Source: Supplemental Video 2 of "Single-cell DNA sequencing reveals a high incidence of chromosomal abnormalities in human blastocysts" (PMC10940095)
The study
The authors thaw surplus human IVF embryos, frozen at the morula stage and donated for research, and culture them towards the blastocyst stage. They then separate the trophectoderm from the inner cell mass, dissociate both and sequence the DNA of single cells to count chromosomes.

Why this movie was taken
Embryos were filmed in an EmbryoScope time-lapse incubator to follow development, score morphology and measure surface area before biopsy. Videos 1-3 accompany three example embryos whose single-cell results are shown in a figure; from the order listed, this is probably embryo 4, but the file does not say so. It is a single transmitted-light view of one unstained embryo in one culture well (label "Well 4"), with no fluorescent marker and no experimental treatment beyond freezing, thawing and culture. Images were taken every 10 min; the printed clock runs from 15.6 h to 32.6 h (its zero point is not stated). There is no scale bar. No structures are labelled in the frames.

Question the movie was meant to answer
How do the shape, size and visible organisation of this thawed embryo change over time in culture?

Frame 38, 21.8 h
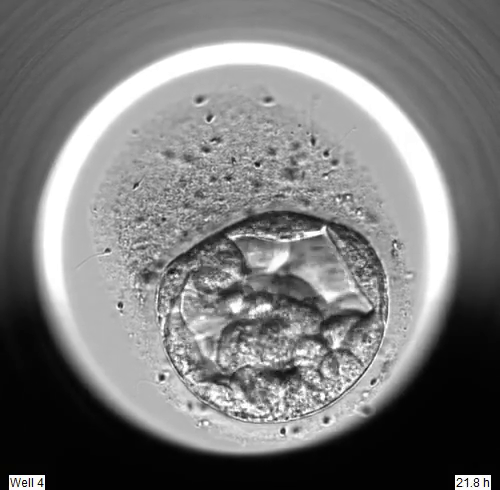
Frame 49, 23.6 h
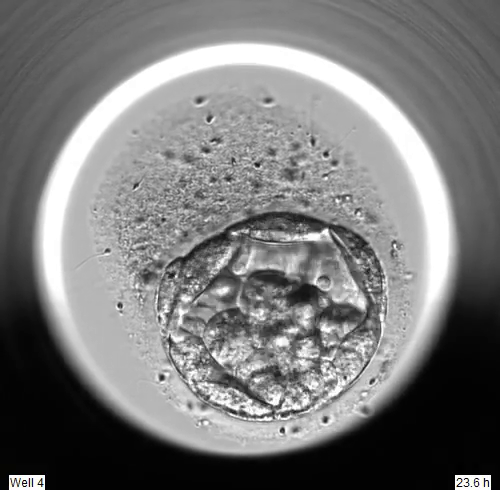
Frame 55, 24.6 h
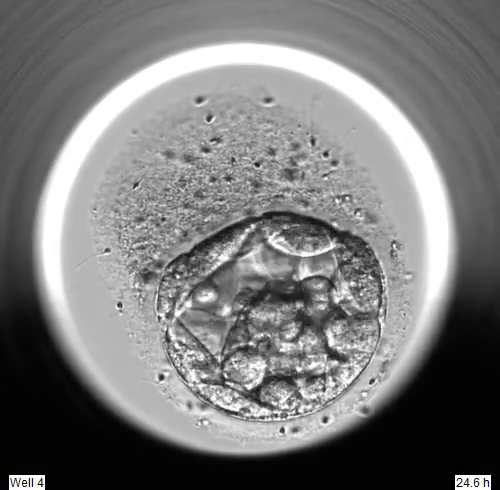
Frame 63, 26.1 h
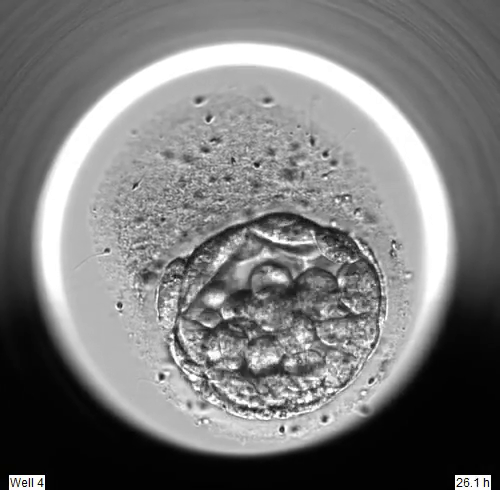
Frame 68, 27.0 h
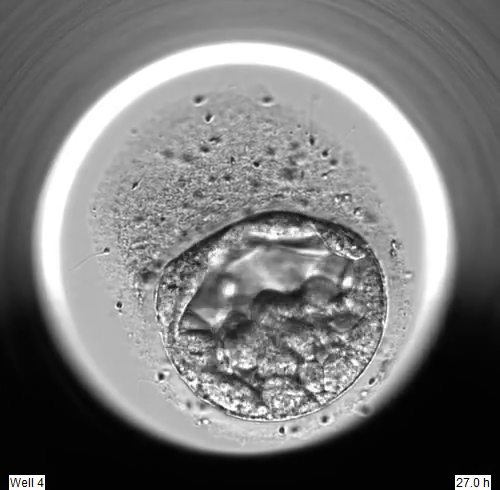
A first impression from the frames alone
The partial collapse is staggered: one flank retracts before the other while the upper chamber stays open. Seen: the far-flank wall thickens and leaves the zona by about 25.0 h. The near-flank space closes only by about 25.5 h, and the wall stands off the zona there and below by 26.1 h. The upper chamber becomes shallower but never disappears, and the embryo refills within about an hour. Known: pressure in one connected cavity equalises quickly, so a simple puncture should relax the wall almost everywhere at once. Inference: regional actomyosin contraction, local rounding of wall cells, or fluid compartments that are still separate fits the half-hour stagger better than one leak. Local differences in wall stiffness or in contact with the zona could also produce it.

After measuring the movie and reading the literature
One flank moves, then the embryo briefly deflates
In one thawed human embryo, one flank left the shell where a single wall cell rounded up, and about an hour later the whole embryo shrank suddenly and refilled; whether the first caused the second is not known.

The cause of these movements cannot be tested in this video: there is no DNA, membrane, myosin or leak marker, and only one focal plane. What can be said is about order and shape, in one embryo.

The order holds. The far (right) flank moves inward by about 5 px over two frames at 24.6-25.0 h, against a baseline spread of 0.42 px per frame, while the left barely moves. A gap is visible there by eye. At 26.0-26.1 h, in one interval, 8 of 8 sectors move inward, most at the bottom and lower left (5.1 and 4.3 px), least at upper right (1.4 px). Refill takes about an hour and the upper chamber never closes. The lag is over an hour, not half an hour, and the near-flank space had narrowed rather than closed by 25.5 h. Drift and rotation do not explain it.

The first event looks local. One flat wall cell thickens from about 18 to 40 px before the gap appears, and two cells later lie in its place. Rounding is seen once; division is inferred. Several things count against it: the two cells look unequal, the larger stays thick long afterwards, one image is missing at the key moment, and a second wall cell at the top rounds without a clear gap, so 1 of 2 rounded cells came with one. The timing only roughly matches human mural mitosis, about 51 min.

The second event fits a brief leak or pressure drop with uneven release from the zona, but contraction is not excluded. It is not confined to the near flank: a fine sector at far upper right also moved 3.6 px. A smaller step follows at 27.3-27.5 h.

The first reader held that uneven timing argues against a leak. Video 3 weakens that premise: one collapse, complete within an interval, moved one side 26.6 px and another 1.6; of 2 collapses measured there, 1 came in two steps. Video 1 was judged by eye only. Neither was tested for the rounding-then-deflation order.

The paper does not discuss collapse in the text and supplement searched, and Figure 1 shows none; Figures 2-5, titled as chromosome results, were not opened. Partial and repeated separation of the human wall from the zona is already in print, with leakage, contractility and excluded cells proposed. What remains new is modest: sector timing in one embryo and its coincidence with one rounding wall cell. That the rounding caused the later deflation is a guess, at about one in eight.

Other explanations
1. Regional actomyosin contraction (first reader). For: local start of A; thickening could itself be a contraction. Against: thickening is confined to about one cell, and B is simultaneous in all sectors. About 25%; no myosin data, not excluded.

2. Separate fluid compartments. For: bridges cross the cavity and the left space persists while the right narrows. Against: B moves all sectors within one interval. About 15%; not excluded.

3. One simple leak with uneven adhesion or stiffness for the whole sequence. Fits B. Does not easily explain A an hour earlier. The premise that a leak must act evenly is weakened, not refuted, by Video 3 (one interval: 26.6 px on one side, 1.6 on another; flow just outside the zona was -2.7, so small values are uncertain). That collapse was not shown to be a leak. About 20%.

4. Rotation, drift or focus jump: tested and under 5%. Change of the embryo's depth within one plane is not tested.

5. A neighbour moving into the plane mimics a daughter cell. About 35%, given unequal sizes and the missing frame.

6. The excluded cell at upper left shapes separation on the left (visible in frames 63-67). Against: the bottom, away from it, moves most. About 15% as main cause.

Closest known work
Nearest, opened: PMC11247853. States that many human blastocysts collapse one or more times, with 'part or all' of the trophectoderm leaving the zona, and discusses paracellular leakage, trophectoderm contractility and excluded blastomeres. Same: partial, repeated separation and the leak idea. Left as new: only a sector-by-sector timing in one embryo and its coincidence with one rounding wall cell.

Opened, passages only: PMC6993169, collapse >50% volume loss, contraction below that, some embryos collapse repeatedly; PMC6334947, frozen-thawed human blastocysts, contraction related to fewer trophectoderm cells per area, and a warning that one cross-section cannot give true extent; PMC10546075, meta-analysis, mechanism unclear; PMC7618924, mural mitosis about 51 min and periodic collapse in live human blastocysts, no link between them in the passages read.

Not opened: PMC6993166 (abstract); PMC6086804 (unavailable). From memory, unchecked: a mouse study tying collapse to mitotic trophectoderm cells and weakened junctions, not found by search. If as remembered, the mitosis idea is already known in mouse.

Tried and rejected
Cavity area by texture: mask unreliable, not used. Drift, rotation, focus jump: rejected. A single wave passing from one flank to the other: not supported; between the events (57->62) flow is near baseline or outward in most sectors, and B is inward everywhere in one interval; a faster wave within 10 min cannot be excluded. 'Uneven retraction rules out a leak': not supported, given one-interval uneven collapse in Video 3. Rounded wall cells are visible before that collapse in frames 65-68, but were not counted against collapse-free periods, so they are a lead only.

